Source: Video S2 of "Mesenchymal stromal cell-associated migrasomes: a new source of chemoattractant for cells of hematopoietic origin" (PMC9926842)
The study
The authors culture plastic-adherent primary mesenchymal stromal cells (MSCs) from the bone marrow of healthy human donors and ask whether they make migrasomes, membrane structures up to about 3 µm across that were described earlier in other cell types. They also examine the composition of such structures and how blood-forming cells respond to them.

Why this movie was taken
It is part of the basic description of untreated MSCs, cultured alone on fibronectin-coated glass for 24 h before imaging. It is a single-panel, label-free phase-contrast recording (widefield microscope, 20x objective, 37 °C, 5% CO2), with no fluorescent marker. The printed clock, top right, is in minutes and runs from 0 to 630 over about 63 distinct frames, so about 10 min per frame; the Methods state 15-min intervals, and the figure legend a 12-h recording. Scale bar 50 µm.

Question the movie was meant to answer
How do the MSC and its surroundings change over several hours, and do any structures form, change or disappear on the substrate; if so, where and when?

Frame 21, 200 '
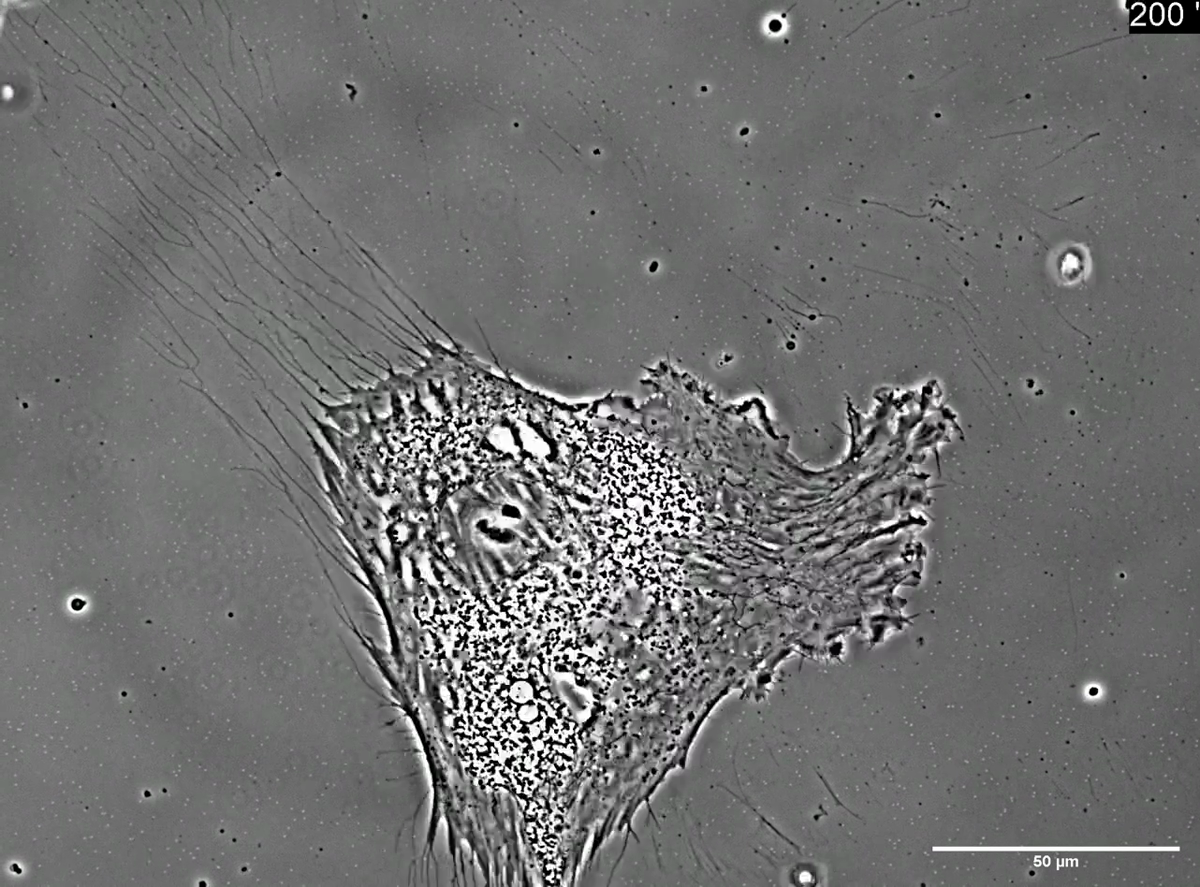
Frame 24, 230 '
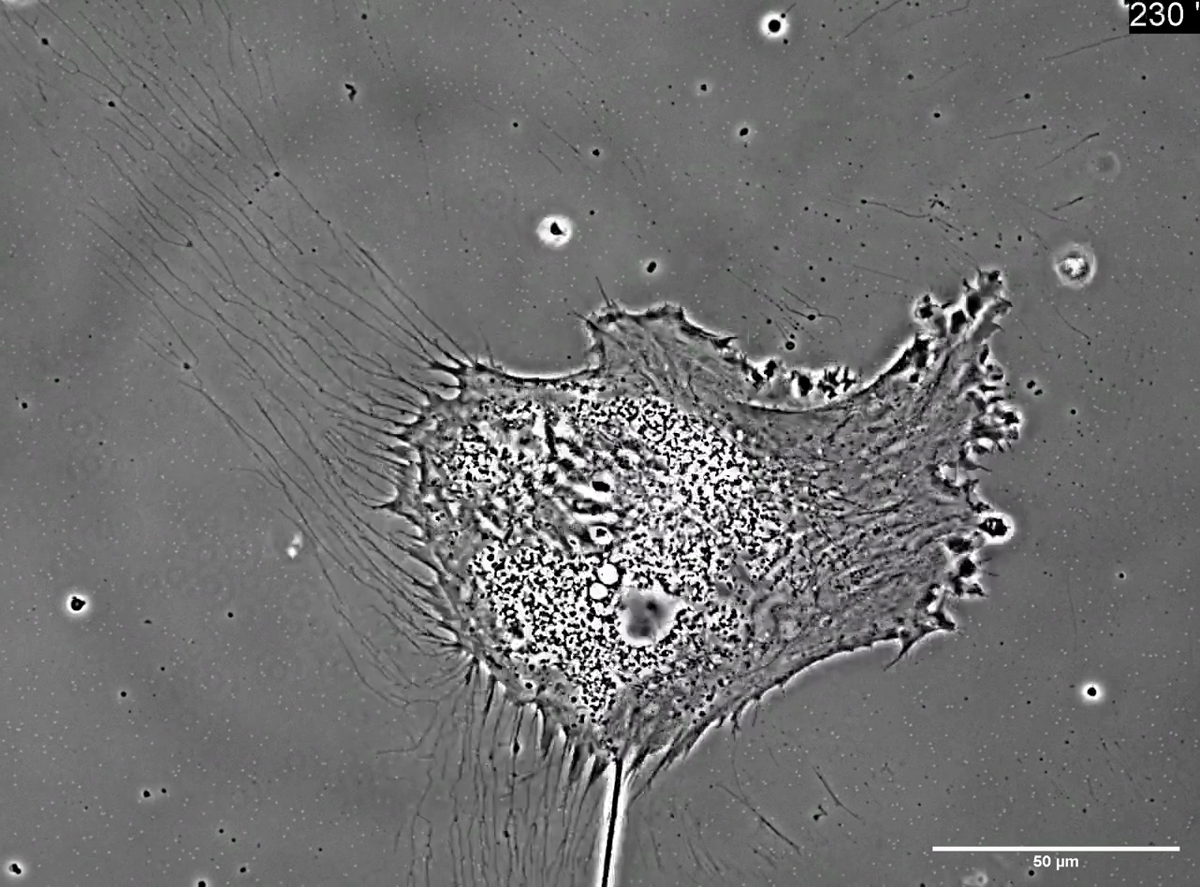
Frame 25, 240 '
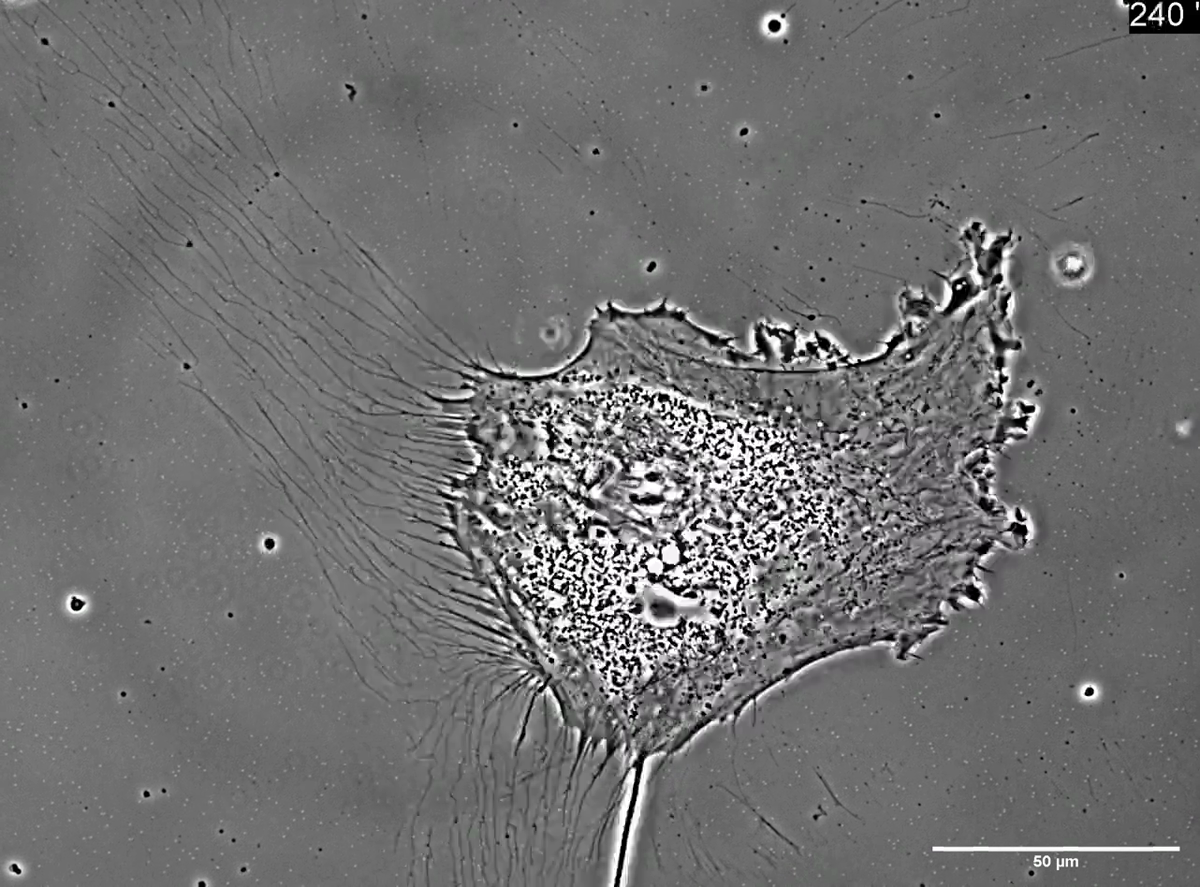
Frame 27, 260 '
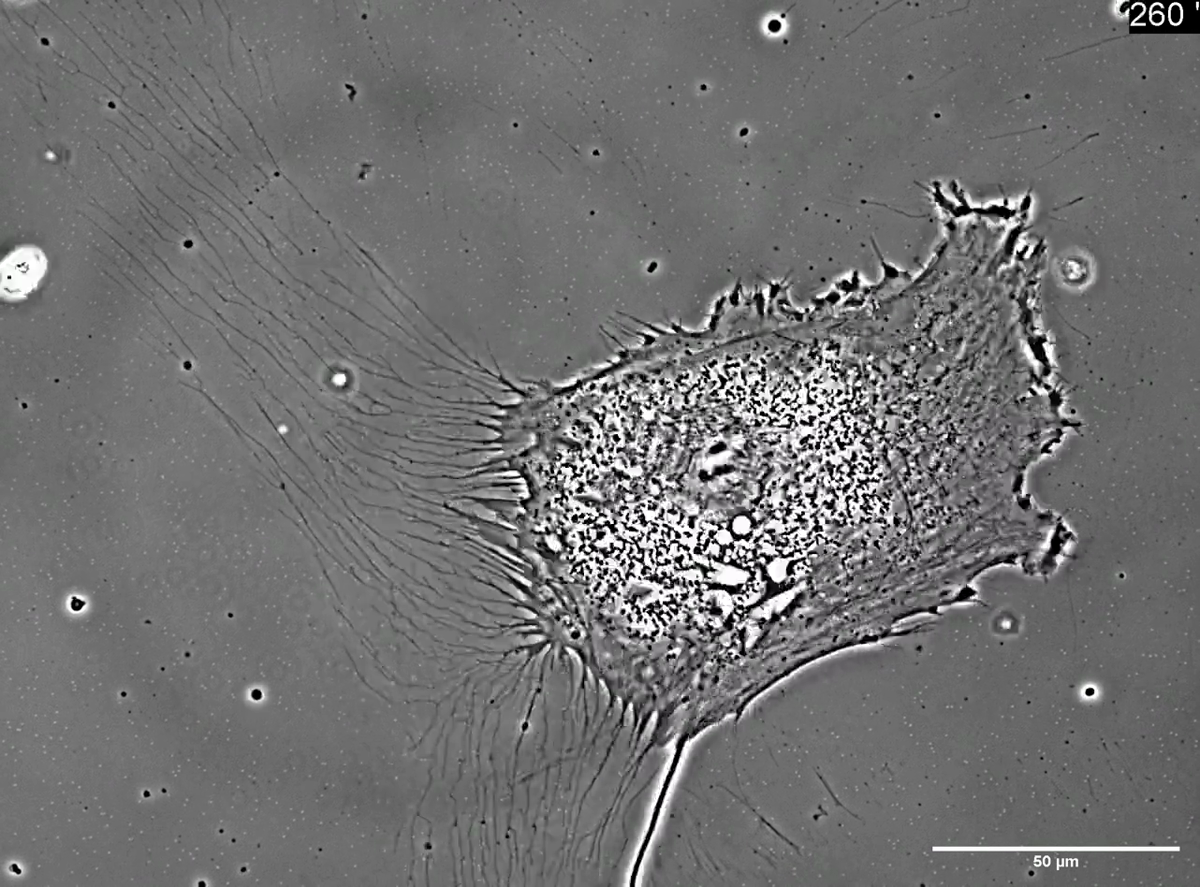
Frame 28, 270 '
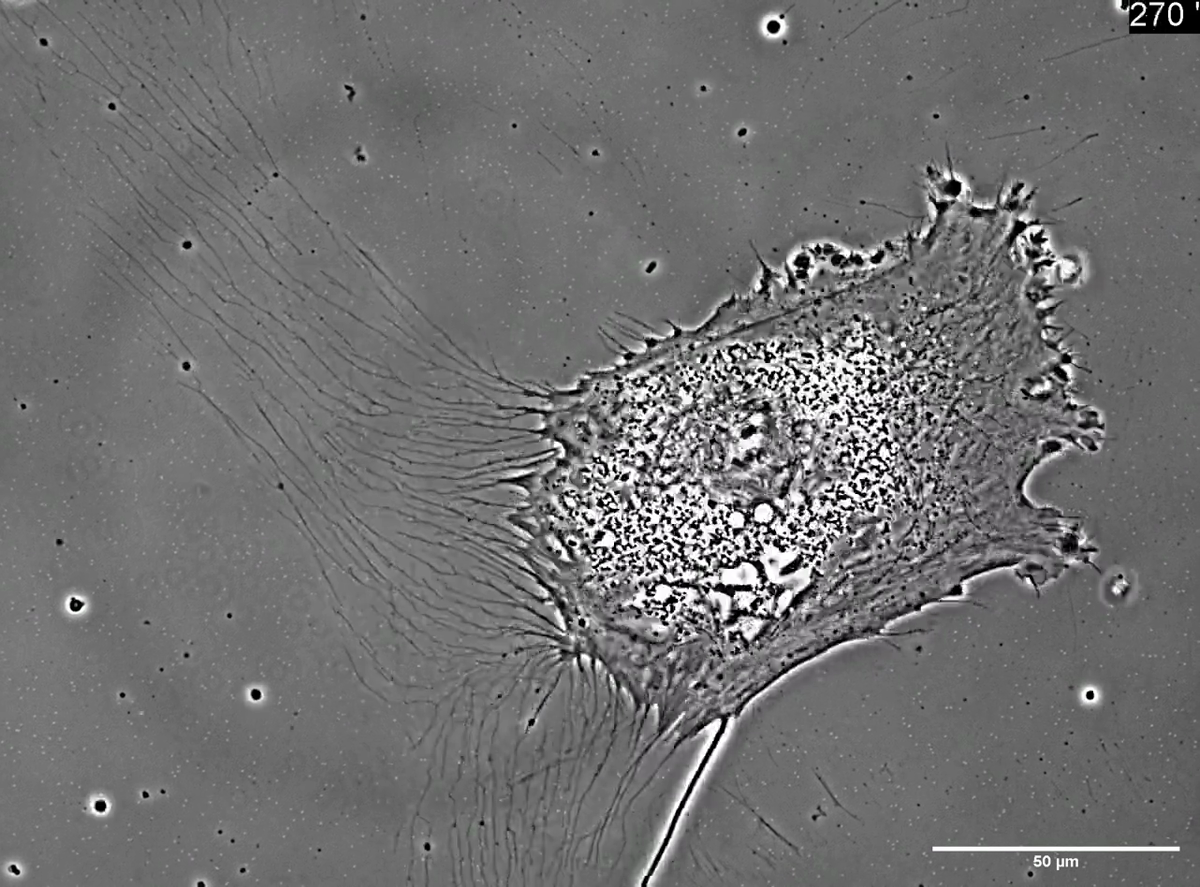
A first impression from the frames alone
Migrasome-like bodies swell long after the cell has gone, with very different delays on neighbouring fibres. Seen: round dark bodies rise in place from bare or barely thickened fibres, typically 30-150 min after exposure, widen to about 1.3-2.6 µm, then stop. Some sites reach full size within 20-60 min while similar nearby forks stay bare. The last large one appears on the most recently peeled flank between 570 and 630 min and reaches about 2.1 µm while the cell body is almost out of view. Known: migrasomes form at forks and tips of retraction fibres in other cells. Inference: membrane is probably drawn from the fibre network itself, and a local trigger (tetraspanin-rich domain assembly, loss of tension, an adhesion site) sets the delay. The variable lag is not explained by the background.

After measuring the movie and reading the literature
Migrasomes swell in place behind departed stromal cell
In one movie of one crawling stromal cell, 28 followed bodies swelled on the threads it left behind, about one to three hours after the ground was bared; the source paper already shows this growth, and nearby bodies started at more similar delays than chance, not more different ones.

Two things must come first. The striking part of the title, very different delays on neighbouring fibres, did not survive testing. And the tests for cause (labels, cutting fibres) cannot be run on a label-free movie.

What is really there is growth in place. As the stromal cell crawls off it leaves thin retraction fibres, and bodies swell at points along them. I followed 28, picked by hand. None of the 28 arrives in one step; 22 of 28 rise gradually from clean bare ground, and 6 already had a dark knob or fibre at the site. Floating debris gives the comparison: on ground the cell never covered, 8 of 8 new particles arrive in one step. Twenty-five of 28 bodies stay within 0.8 µm. Most take about 50 min to grow, reaching 1.3-2.5 µm. The late body on the last-peeled flank is real.

The wait from exposure to swelling has a median of 85 min and ranges from 50 to 170 min. Onset follows exposure more closely than random later timing would (rank correlation 0.95; null 97.5th percentile 0.74), but a broad random lag fits equally well, so there is no evidence of a sharp timer. Lag shows no link to final size or growth time. It is tightly bound to how far the cell has gone (rho 0.76), and distance is as constant as time, so the two cannot be separated.

Nearby bodies are, if anything, alike: within 30 µm, 36 pairs differ by 24 min against 36 by chance (p = 0.0013; 0.014 without hand-timed sites). Within 20 µm, 13 pairs give no significant difference, p = 0.12. One trio with delays of 100, 160 and 170 min makes the contrast. Bodies do not all simply stop: early ones end at 0.78 of peak area, somewhat lower than static particles (p = 0.04).

The supposed membrane supply from adjoining fibres is unsupported; fibres beside 27 testable bodies fade less than controls, though optics limit that test.

Growth in place is also seen in Video S1. Three other movies start too late to test it.

The source paper describes this maturation, and Fig. 1J is this very movie, with staggered growth visible in its insets. Studies in NRK cells place integrin and lipid steps before expansion, and a review gives formation as taking hours, so a lag is expected. What remains is a timing measurement from one cell, not a new phenomenon.

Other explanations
1. Settling debris, about 0.03 for the set. For: debris lands throughout, including 4 unpicked one-step spots on former cell ground. Against: 8 of 8 new particles on never-covered ground arrive in one step; 0 of 28 bodies do.
2. Bodies sliding in, about 0.03. For: 3 of 28 shift 1.1-1.6 µm. Against: 25 of 28 stay within 0.8 µm.
3. Delay set by how far the cell has retreated, or by tension, rather than elapsed time: not excluded, about 0.35 as a contributor. Distance to the cell at onset is as constant as lag (CV 0.35 each) and strongly tied to it (rho 0.76, p = 3e-6), as expected for a steadily leaving cell. Time and distance cannot be separated in this movie. Nearby bodies having similar lags also suits a shared regional influence.
4. Membrane drawn from adjoining fibres (first reader's inference), about 0.2. The available test came out against it: fibre contrast 2.6-6 µm from 27 testable bodies falls less than in control fibres (body minus control +0.10 ± 0.02; only 5 of 27 negative). Halo and resolution prevent exclusion.
5. Focus or contrast drift: cannot explain growth, since static particles stay visible and stable meanwhile; may explain part of the later shrinkage.

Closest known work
Nearest, opened: PMC9926842 (source): same bodies, same movie, growth and staggering illustrated; only the lag numbers and neighbour test are left.
PMC5674152 (opened): NRK cells; integrin puncta appear first on fibres and grow into migrasomes that stay where they form; lifetime about 200 min. No exposure-to-onset lag in passages read.
PMC10397319 (opened): PIP5K1A, PI(4,5)P2 and Rab35 gather at formation sites before growth, NRK cells; a candidate mechanism for a lag.
PMC11473597 (opened, review): migrasomes take hours, at branch points or tips; activity at sites hours before biogenesis (citing Liang 2023, not opened).
PMC9950420 (opened): swelling first, then TSPAN4 recruitment; 252 migrasomes followed.
PMC7617726 (abstract only): biophysics review.
Left as new: a lag distribution (n = 28, one cell) and nearby sites being more alike within 30 µm.

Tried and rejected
- 'Neighbours differ greatly': tested at 20, 30 and 40 µm, with and without hand-timed sites; came out opposite or null.
- Local fibre depletion: opposite sign to the prediction.
- Time as a better predictor than distance: a tie, CV 0.35 each (replacing the uncorrected tie at 0.44).
- Automatic onset failed at 23 and 37 and ran late at 11; set by eye, results also given without them.
- Automatic traces in Video S1 are unreliable before exposure; no lag given.
- First registration script failed and was replaced.
- Fraction of forks that stay bare: not measured.
- Two targeted searches for a published exposure-to-onset lag found none.

